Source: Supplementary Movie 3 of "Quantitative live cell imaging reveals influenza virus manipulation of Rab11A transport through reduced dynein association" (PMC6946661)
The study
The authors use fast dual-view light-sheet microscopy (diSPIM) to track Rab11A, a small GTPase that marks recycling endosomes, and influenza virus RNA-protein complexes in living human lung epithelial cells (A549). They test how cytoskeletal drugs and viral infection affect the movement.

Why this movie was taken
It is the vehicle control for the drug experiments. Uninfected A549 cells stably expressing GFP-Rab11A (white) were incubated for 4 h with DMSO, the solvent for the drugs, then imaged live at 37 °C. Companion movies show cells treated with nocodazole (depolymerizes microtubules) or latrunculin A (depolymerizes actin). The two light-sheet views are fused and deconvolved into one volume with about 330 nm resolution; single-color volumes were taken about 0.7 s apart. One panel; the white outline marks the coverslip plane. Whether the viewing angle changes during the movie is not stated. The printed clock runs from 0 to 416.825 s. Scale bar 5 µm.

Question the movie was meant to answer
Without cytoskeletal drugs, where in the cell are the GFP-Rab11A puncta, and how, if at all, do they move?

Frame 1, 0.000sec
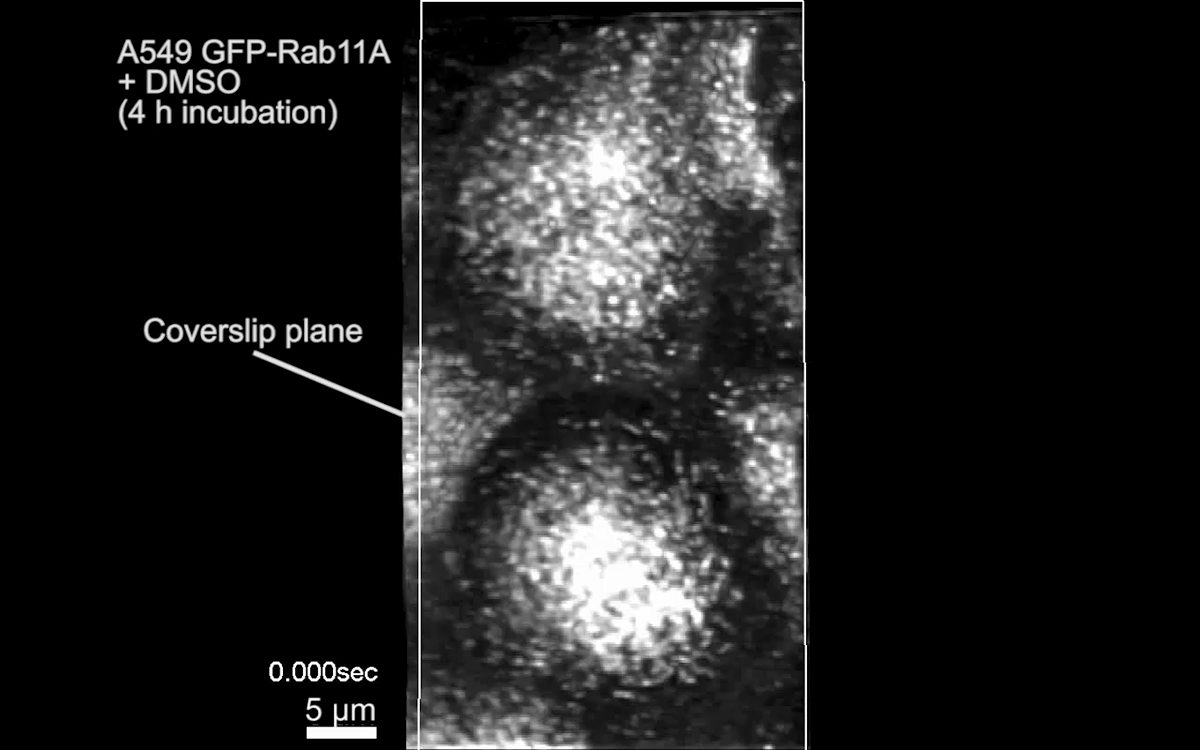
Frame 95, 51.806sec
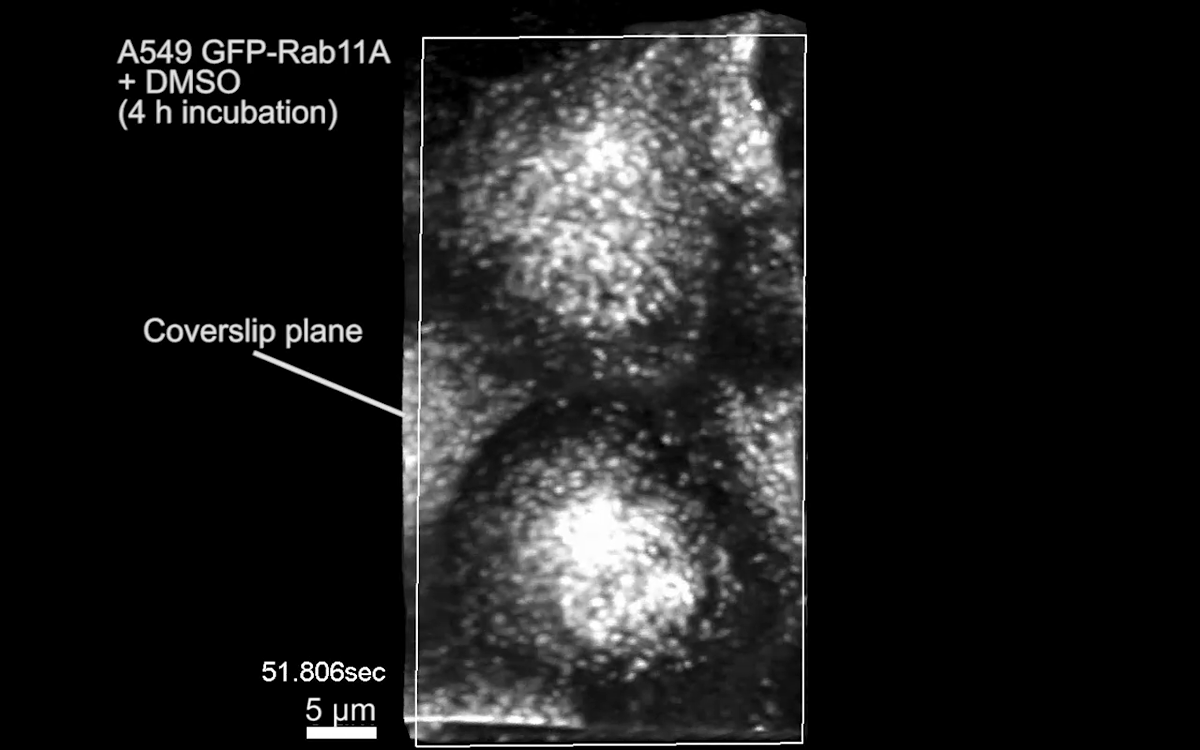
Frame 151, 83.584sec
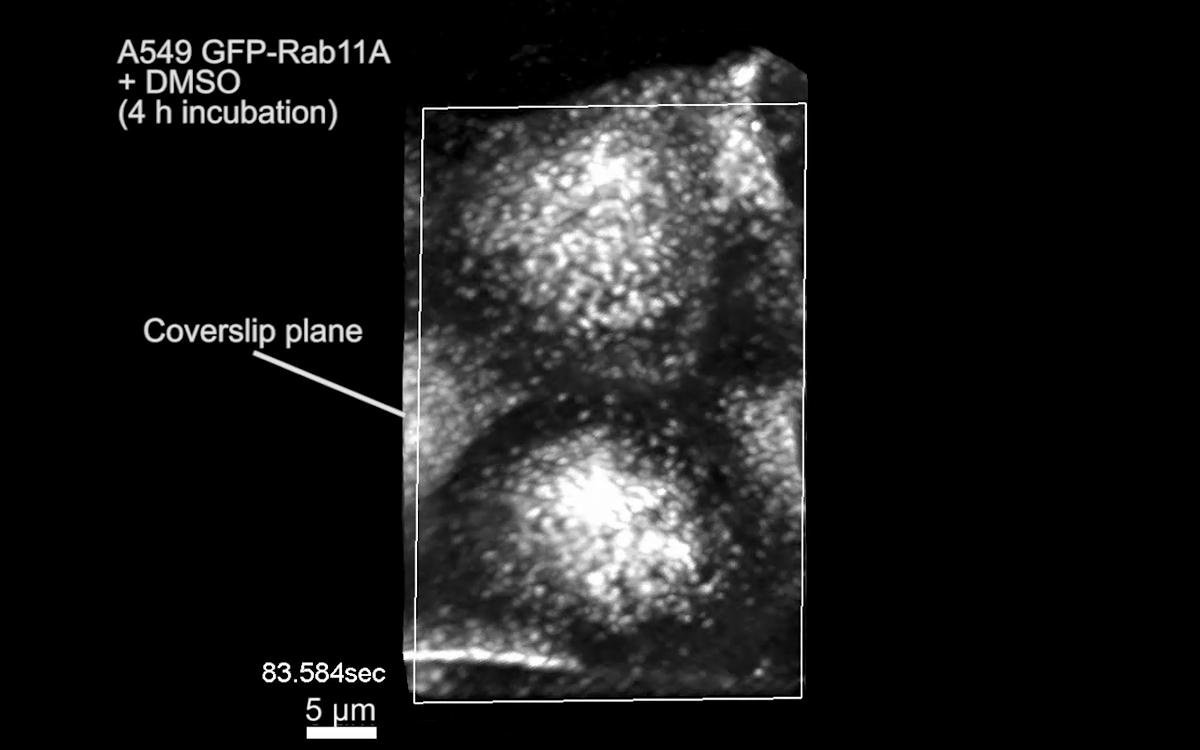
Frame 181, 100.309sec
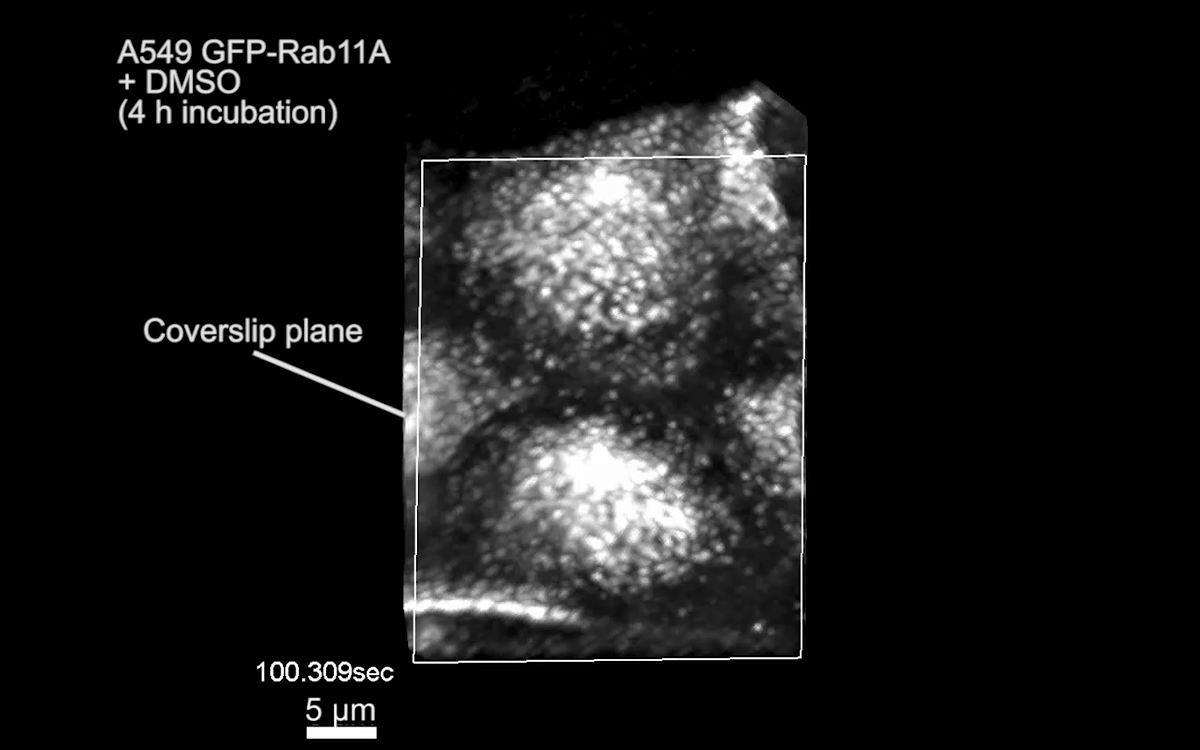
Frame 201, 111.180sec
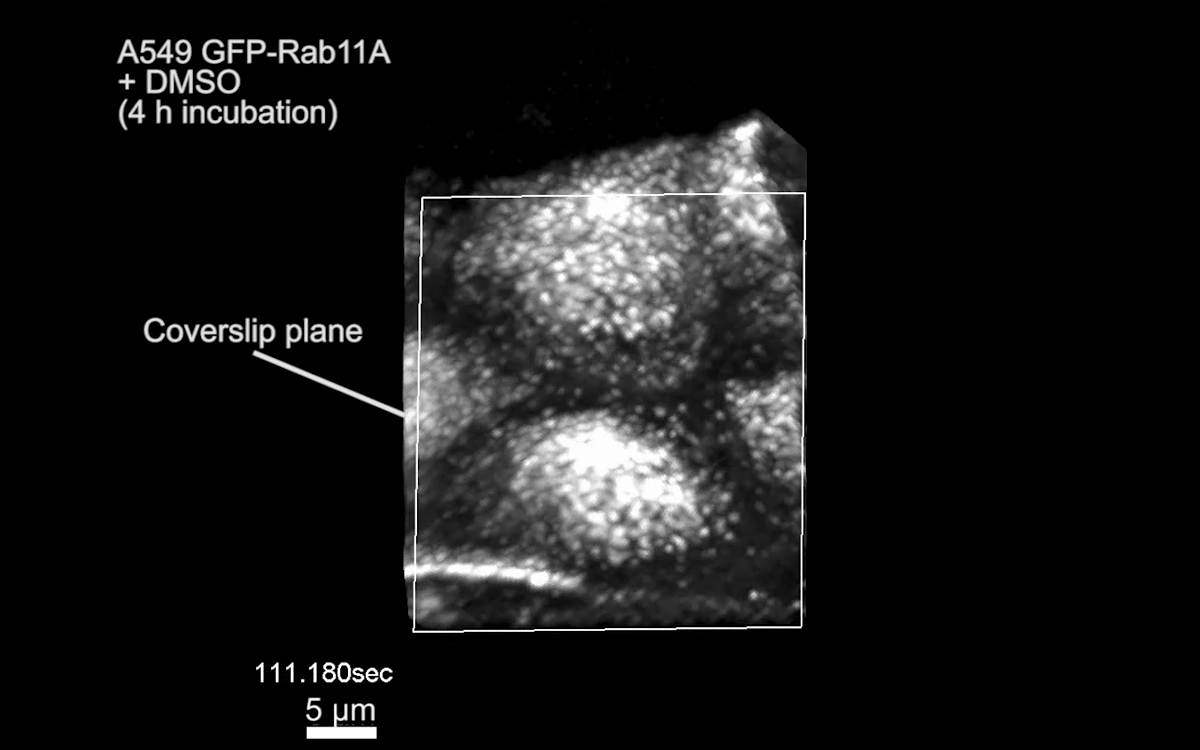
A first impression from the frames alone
The same flank of one cell repeatedly shows linear Rab11A arrangements, ending with two endosomes running along one arc. Seen: curved, roughly parallel streaks lie along this margin at about 0-11 s. A streak of about 4 µm forms and breaks up at about 336-340 s, leaving a broken row of puncta by 350 s. At 388-411 s, two puncta in succession each travel about 3.5-4 µm along one arc there at about 0.3 µm/s. The notes treated these as separate events, and gave the early streaks little weight because they looked rounder later. Inference: a long-lived microtubule or cortical actin bundle may follow this cell-cell-facing margin and act as a preferred circumferential route, not simply a radial path between hub and periphery. Intermediate views are tilted, so continuity of one track over 7 min is not shown. The early streaks may partly reflect the elongation that puncta in all cells show near the top-down view.

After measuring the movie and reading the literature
Some endosomes follow the cell edge, both ways
In the one untreated lung cell measured, Rab11A recycling endosomes often leave tracks that follow the curved cell edge, in several sectors and in both directions, but the movie does not show a single lasting road along one side.

Three limits come first. No filament is labelled, the 3D volumes are not available, and only one cell was measured. An automatic tracker also failed its control: permuted frames gave more long runs than the real order, and real margin runs were not more edge-parallel in two of three windows.

The movie rotates, so a place on the screen is not a place in the cell. I recovered the tilt from the drawn coverslip outline (fit error 0.23 px) and put the lower cell's margin into coverslip coordinates at the height where its puncta stay still, about 3.6 µm above the plane.

All three kinds of event are real. Early streaks form an arc on the upper and upper-right margin and drift along it. A streak appears on the right flank near frames 601-613 and breaks into a row by 629. Late puncta run several µm along the upper margin at about 0.26-0.45 µm/s, read by eye. Another late streak lies close to the mid streak on the right flank, where runs converge from opposite directions.

They are not one place: the mid streak and the late upper runs are about 70 degrees or more apart. Path overlap is clear only locally and briefly. On the right flank, 3 of 3 pairs of the last three windows, about 85 s in all, beat every shifted control. Across the gap of more than four minutes, 2 of 6 pairs do so there, 0 of 6 next to it and 1 of 6 on the upper margin. A lasting bundle is neither shown nor fully ruled out, and slowly moving puncta could cause part of the short-term overlap.

The edge-following part survives in narrow form. Margin tracks exceed a null with the same puncta shapes in 4 of 4 windows and 29 of 32 sector-windows, but the left sector is negative in two windows, the bottom shows none in three, and the core has a small excess in two. Foreshortening on the dome could inflate it. A streak measure did not separate nocodazole from control.

The ordinary explanation is microtubule transport on filaments that bend along the edge; this is inferred from the paper's drug data, not tested here. The paper already draws edge-following tracks (Fig. 1b), shared curved bundles (Movie 2) and rim tracks (Movie 5) without comment. Fig. 3 was read only by caption. Two searches found related microtubule transport only.

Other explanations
1. One long-lived bundle on this flank (first reader): about 10%. For: 2 of 6 cross-gap pairs at -30 to +20 degrees. Against: events at two sites, 0 of 6 and 1 of 6 pairs elsewhere, edge-following also in other sectors (margin at 315 degrees 0.30 vs 0.12).
2. Projection: near top-down, motion up or down the dome is foreshortened, so edge-parallel motion looks longest. About 50% that it inflates the bias (can act together with the main explanation). Needs 3D tracks; cannot be run.
3. Puncta elongated by imperfect dual-view fusion (reviewer remark on Movies S3, S4, S5, S8 in the supplied extract). Explains much of the streakiness (first window, upper sector: 0.33 single frames, 0.36 null) but not 0.52 in the moving projection, nor the kymograph slopes; it does account for the bottom sector.
4. Slowly moving or jiggling puncta, not successive users of a track, cause the right-flank map overlap: about 35%. A temporal percentile was subtracted, which does not remove them.
5. Actin route: about 10%. Against: latrunculin leaves faster, straighter motion and rim tracks.

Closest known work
PMC6946661 (source, opened; the only paper opened, and the nearest): same cells; reports microtubule-dependent Rab11A runs and draws tracks along edges and on shared bundles. Left over: a number for edge-following in one DMSO cell, and short-term path overlap on one flank.
Not opened, search openings only: PMC3120830 (influenza RNPs with Rab11 move along microtubules in both directions, infected cells, no edge route stated); PMC9262236 (RSV RNPs with Rab11 on microtubules, about 10% fast and directed); PMC7710357 (Rab6 vesicles to peripheral microtubule ends, other cargo and outward). None of the hits of two searches stated edge-following Rab11A tracks; this is not a thorough review.

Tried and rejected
Automated tracking: 21-22 long straight runs per window but 26-38 after permuting frame order; tangential fraction at the margin 0.75, 0.70, 0.82 real against 0.58, 0.82, 0.80 permuted, so no support for the reading in 2 of 3 windows. Not used as evidence for it.
Orientation-free streak coherence: excess 0.10-0.13 in DMSO, 0.09-0.12 in nocodazole; does not separate moving from stalled cells. Transient fraction differs in the expected direction (0.54-0.77 vs 0.48-0.49), one field each, with slow view rotation included.
Bottom sector of the edge index: no excess over references in 3 of 4 windows; left sector negative in 2 of 4.
Whole-margin path correlation: 6 of 10 pairs beat all shifts, but margin shape may contribute; sector tests preferred: 6 of 10 (-30 to +20), 3 of 10 (0 to 60), 1 of 10 (upper).
Locating Movie 2 in Movie 3: best matches scattered.

